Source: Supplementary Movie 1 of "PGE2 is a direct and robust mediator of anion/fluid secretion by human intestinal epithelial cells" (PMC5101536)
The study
The authors grow organoids, three-dimensional cultures of intestinal crypt epithelial cells, from human biopsies and surgical specimens. They add compounds that may act on anion and fluid transport, and follow the organoids by time-lapse imaging and with a plate scanner that measures their cross-section area.

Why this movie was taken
It is part of setting up the assay, using forskolin (10^-5 M), a drug used as the reference stimulus. The organoids are from human jejunum, filmed 10 days after passage; the paper says organoids more than 7 days after passage are mostly multilobular. There is one panel, in phase contrast, with no fluorescent marker, taken on an EVOS-FL microscope at 37 °C and 5% CO2. Images were taken 1 min apart for up to 60 min; the printed clock runs from 0 hr 00 min to 1 hr 00 min. The exact moment of forskolin addition relative to the first frame is not stated. Scale bar 1000 µm.

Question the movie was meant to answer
Do the size, shape or appearance of the organoids change over the hour with forskolin, and if so when, and is it alike in all of them?

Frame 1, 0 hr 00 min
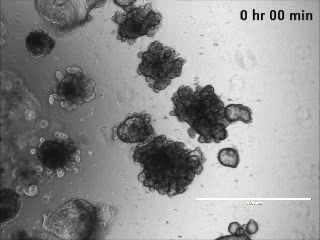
Each organoid is a closed sheet of human jejunal crypt epithelium, normally with the apical membranes facing an internal lumen and the basal side facing the gel and medium. Stem and progenitor cells in the buds renew the sheet, and shed cells and secreted fluid stay trapped inside. Forskolin activates adenylyl cyclase. From other work, the resulting cAMP acts through PKA to open apical CFTR, while basolateral NKCC1 keeps the cells loaded with chloride. Chloride and bicarbonate leave into the lumen, and sodium and water follow. Because the lumen has no outlet, net secretion should distend the organoid, so its outline can serve as a readout of transport.

At this point most organoids are multilobular, as expected 10 days after passage: crypt-like buds crowd around dense cores, the largest about 600 µm across. The cores are opaque probably because folded epithelium overlaps and dead cells have accumulated, so their lumens cannot be judged. A separate small cyst, about 180 µm wide, and the pale lobe beside the central organoid already hold clear lumens inside a distinct epithelial wall. Their slightly angular outlines suggest they are not tightly inflated. Since the time of forskolin addition is unknown, this is a starting reference, not a proven unstimulated state.

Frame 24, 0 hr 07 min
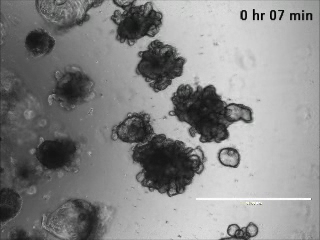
Net fluid entry becomes visible at about 4 to 5 min, and it starts almost together in cysts and multilobular organoids. By 7 min the topmost organoid covers roughly 15% more area than at the start, the one above the central organoid about 10%, and the central and densest ones about 5%. Each gain is small across, but all the outlines move the same way, as expected if fluid enters many closed lumens at once. A focus change near 1 min makes outlines look slightly smaller for a while, so the true start could be a minute or two earlier.

The free cyst beside the central organoid widens by about 5% and its wall looks thinner, yet it keeps its blunt corner. It is therefore enlarging without clearly rounding. The small cysts at the lower edge widen by a similar amount, and peripheral buds on several multilobular organoids open into pale loops. In the organoid above the central one, the edge of a rounded compartment is just appearing; folds and debris may hide other early filling.

The lobe attached to the central organoid stays bent. On the far side, focus blurs the buds, so little can be said there. A lag of minutes fits rapid CFTR-dependent secretion, but the channel's activity is inferred.

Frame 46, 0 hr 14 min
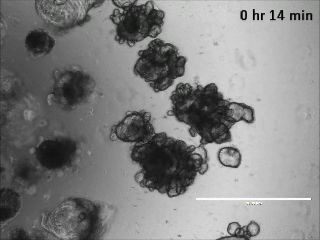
Filling is now fast, and it shows in the outlines and interiors of the multilobular organoids together. Within these 7 min the in-focus organoids each gain about 10 to 15% in area, or 5 to 7% across. In the organoid above the central one, the rounded compartment becomes translucent. In the central organoid, the lower bud clears into a smooth-walled dome, a pale band spreads through the upper buds, and a thin-walled sheet stretches between the bent lobe and the lower bud. Secreted fluid is probably separating folded epithelium and stretching its walls, so less overlapping tissue blocks the light. Because clearing builds steadily while the outer buds shift outward, focus drift alone is an unlikely cause.

Cross-section area therefore already reports the filling, although it says nothing about which lumens open. The free cyst widens by about 7%, like its multilobular neighbours, and keeps its blunt corner. A simple cyst and a folded organoid respond alike in relative terms here, which suggests similar net secretion for their size.

On the far side, a pale pocket begins to show beside one organoid's core, although it is out of focus. The smaller of the two darkest barely changes. The larger may be widening slightly, but its blurred buds make that uncertain.

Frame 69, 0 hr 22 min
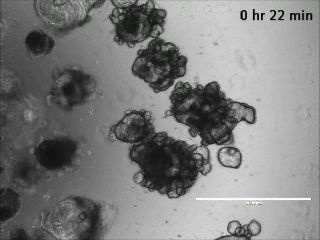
Net secretion is now opening lumens in the densest organoid of the main group. Beside its opaque core, a pale crescent appears by about 16 min and steadily lengthens and brightens, while buds on both flanks are pushed outward. Fluid is probably lifting the epithelium off a compact mass of shed cells, or unfolding overlapping walls; the persistently dark core fits trapped debris but doesn't prove it. In the organoid above the central one, pale compartments enlarge and look increasingly continuous, and the central organoid's upper band and lower dome keep clearing.

Outlines keep growing, with these organoids and the smaller one touching the densest roughly 4 to 5% wider than at 14 min. That is a little less than the gain over the previous interval. The free cyst and the small cysts at the lower edge widen by about 5%, so a single thin-walled lumen and a folded organoid still keep pace.

The organoid on the far side with a pale pocket clears further around its core, although it is out of focus. Of the two darkest there, the smaller stays unchanged and the larger widens by only about 2%, close to what can be measured, so the response is broad but uneven.

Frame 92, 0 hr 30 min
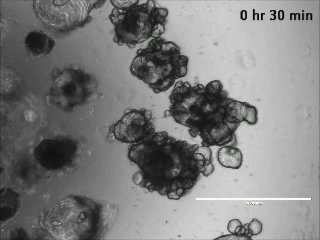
Secretion continues, a little more slowly, and the central organoid now deforms as one connected, pressurised body. Its upper pale regions broaden into larger translucent windows, the lower dome widens, and the bud at its top is carried outward. The bent lobe also fills out, especially toward its tip, without fully straightening. Fluid is probably spreading through partly joined lumens, though a projected view can't prove they connect.

The organoid above widens by about 4%, which would mean roughly 12% more volume if it grew equally in all directions. Thin-walled cysts beside the densest organoid enlarge too, while its core stays opaque. The free cyst and the lower-edge cysts widen by a similar 4 to 5%.

No lumen visibly collapses, so fluid entry still exceeds leakage. From work on human intestinal T84 cells, cAMP-activated basolateral potassium channels (KCNQ1/KCNE3) support chloride secretion (PMC4154654); these frames cannot test that. The far-side organoid keeps clearing around its core. The larger of the two darkest widens slightly again without clearing, so it probably takes up fluid behind tissue or debris that blocks the light, while the smaller one shows no convincing change.

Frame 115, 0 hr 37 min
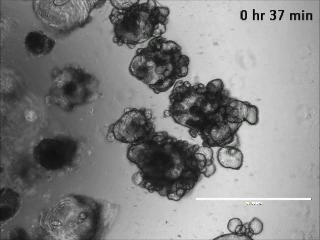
Swelling continues but has clearly slowed: most in-focus organoids now widen by about 1 to 2%, the one above the central organoid by 2 to 3%, against 5 to 7% between 7 and 14 min. A larger body needs more fluid for the same widening, but the estimated volume gain per interval has also fallen by about half. Rising wall tension, leakage or a weakening ion drive could each explain this. A rounded compartment becomes distinct in the pale interior of the organoid above the central one, probably as fluid pushes overlapping lobes apart, though a slight change in focal level could also sharpen that boundary.

The central organoid's top bud moves outward and its lower edge advances while the attached lobe stays bent. The epithelial sheet therefore still yields to the pressure, whether by stretching cells or releasing folds.

In the densest organoid, the outer cysts and flank lobe keep expanding, and the pale crescent beside the core grows brighter, with fine dark lines crossing it. These may be walls of neighbouring lobes seen through the opening lumen.

The far-side organoid with the cleared rim keeps clearing. The larger of the two darkest also widens by about 2%, whereas the smaller remains unchanged, so the uneven response persists.

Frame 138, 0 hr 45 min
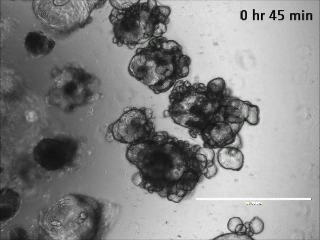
Secretion still outpaces leakage, at the slower pace reached by 37 min. The organoid above the central one widens by about 2%, and its pale interior spreads between the darker lobes. In the topmost organoid of the chain, the inside now clears beside the dark core as its outer buds move outward, probably as fluid parts folds that had blocked the light. Its outline grew most in the first 22 min, so in this densely folded organoid clearing follows swelling.

The central organoid grows at several edges at once, its top bud, bent lobe and lower dome all advancing, which fits pressure acting throughout rather than one bud filling. In the densest organoid, the pale crescent beside the core keeps brightening and becomes more continuous while the outline widens by about 2%. A growing fluid pocket beside the core explains both.

The free cyst and the lower-edge cysts widen by a similar 2 to 3%. The larger of the two darkest organoids also keeps enlarging slightly, while the smaller remains unchanged. No wall visibly ruptures, so the epithelium still appears to be accommodating the added volume.

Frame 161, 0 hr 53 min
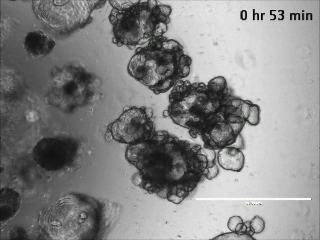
Net secretion persists close to the hour at an almost steady, slow pace. The organoid above the central one widens by about 2 to 3% and the central and densest ones by 1 to 2%, much as in the previous interval, so swelling has slowed from its early rate without reaching a plateau. In the densest organoid, the pale crescent broadens into a rounded, bright compartment beside the core while its lower buds and outer cysts move outward. Continued filling best explains clearing and expansion together: fluid is probably enlarging a pocket between the epithelium and the trapped debris.

The central organoid's top bud keeps advancing, and rounded compartments become distinct at the base of its bent lobe. Fluid may be separating overlapping walls there, although a small focus change could sharpen them too.

The free cyst widens by a further 2 to 3%, so its wall still stretches. The gap between it and the outer cysts of the densest organoid has nearly closed. The larger of the two darkest organoids enlarges slightly without clearing, and the smaller does not respond visibly. No lumen collapses, so any leak remains smaller than fluid entry.

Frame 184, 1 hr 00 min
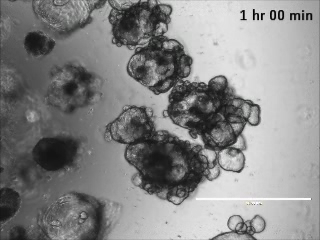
Fluid entry still exceeds leakage at the end of the hour, but it has slowed. The organoid above the central one widens by only 1 to 3% and most others by 1 to 2%, against 5 to 7% between 7 and 14 min. Rising wall tension, leakage, crowding or a weakening ion drive could slow filling; no plateau is reached.

The central organoid's top bud and sides edge outward, and a rounded lobe becomes distinct inside its upper pale window. The densest organoid's outer wall and lower buds advance slightly, and the pocket beside its core keeps brightening. The free cyst widens by about 2% yet keeps its blunt corner, perhaps because gel or a neighbour restrains it there.

The smaller of the two darkest organoids never visibly enlarges; it may be non-viable, debris-packed or lacking an expandable lumen. The larger has widened by about 10% since 14 min while staying opaque, so it probably did respond. Over the hour, outlines began to grow within about 5 min and clearing followed, late in the densest bodies, although early focus changes could mask the first clearing. This fits forskolin-driven secretion, but without an untreated control the movie cannot prove the cause or CFTR's role.

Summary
Human jejunal organoids are closed epithelial sheets, so salt and water secreted across the apical membrane collect in a lumen without an outlet. From other work, forskolin raises cAMP and opens CFTR, supported by basolateral NKCC1 and KCNQ1/KCNE3 (PMC4154654), and sodium and water follow the anions. Cysts and multilobular organoids began to enlarge together at about 4 to 5 min and swelled fastest between 7 and 14 min. Fluid then probably parted overlapping folds, so interiors cleared as outlines grew; a pocket opened beside the densest organoid's opaque core from about 16 min and kept growing. Swelling slowed progressively after 14 min but continued to 60 min, with no visible rupture or collapse.

Over the hour the in-focus multilobular organoids gained roughly 45 to 70% in area. The free cyst widened by about 30 to 40% and gained roughly 60 to 80% in area, so simple and folded organoids swelled comparably.

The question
Yes: size, shape and appearance all change, but not equally. Cysts stretch, with the free cyst keeping a blunt corner; multilobular organoids clear, their buds spread, and their outlines expand. Change is evident by 7 min, pronounced by 30 min, and slower from 37 to 60 min. The larger dark organoid grows by about 10% across from 14 to 60 min without clearing, while the small dark one barely changes. The movie answers the descriptive question clearly for in-focus organoids, and only partly for the blurred far side. Response latency remains unknown because the addition time is unstated. The paper's serotonin and bradykinin movies show much less enlargement in an hour (about 5 to 15% in one measured organoid each), which argues against imaging or handling alone, but those organoids were younger and more magnified. Without untreated or CFTR-inhibited controls the cause is unproven.

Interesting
1. The free cyst's wall area rises by about 60 to 80% if it is roughly spherical, too fast for cell division to explain. Its cells probably flatten; I am fairly confident, though hidden folds could contribute. Confocal imaging of labelled membranes would measure cell height and folding.

2. The larger dark organoid enlarges while staying opaque, so opacity need not mean a failed response. Debris or a thick epithelium may hide its lumen. Confidence is moderate because focus shifts there. Optical sectioning with a viability dye, with and without a CFTR inhibitor, would test this.

3. The organoid above the central one expands more sideways (about 40%) than toward its neighbours (about 15 to 25%), and it ends up nearly touching them. Neighbours or gel may restrict it, or its compliant lobes may simply lie at the sides. This is tentative; rotation could mimic it. Comparing isolated and touching organoids in gels of different stiffness, with three-dimensional volumes, would separate these explanations and show whether crowding helps slow late swelling and biases area readouts.

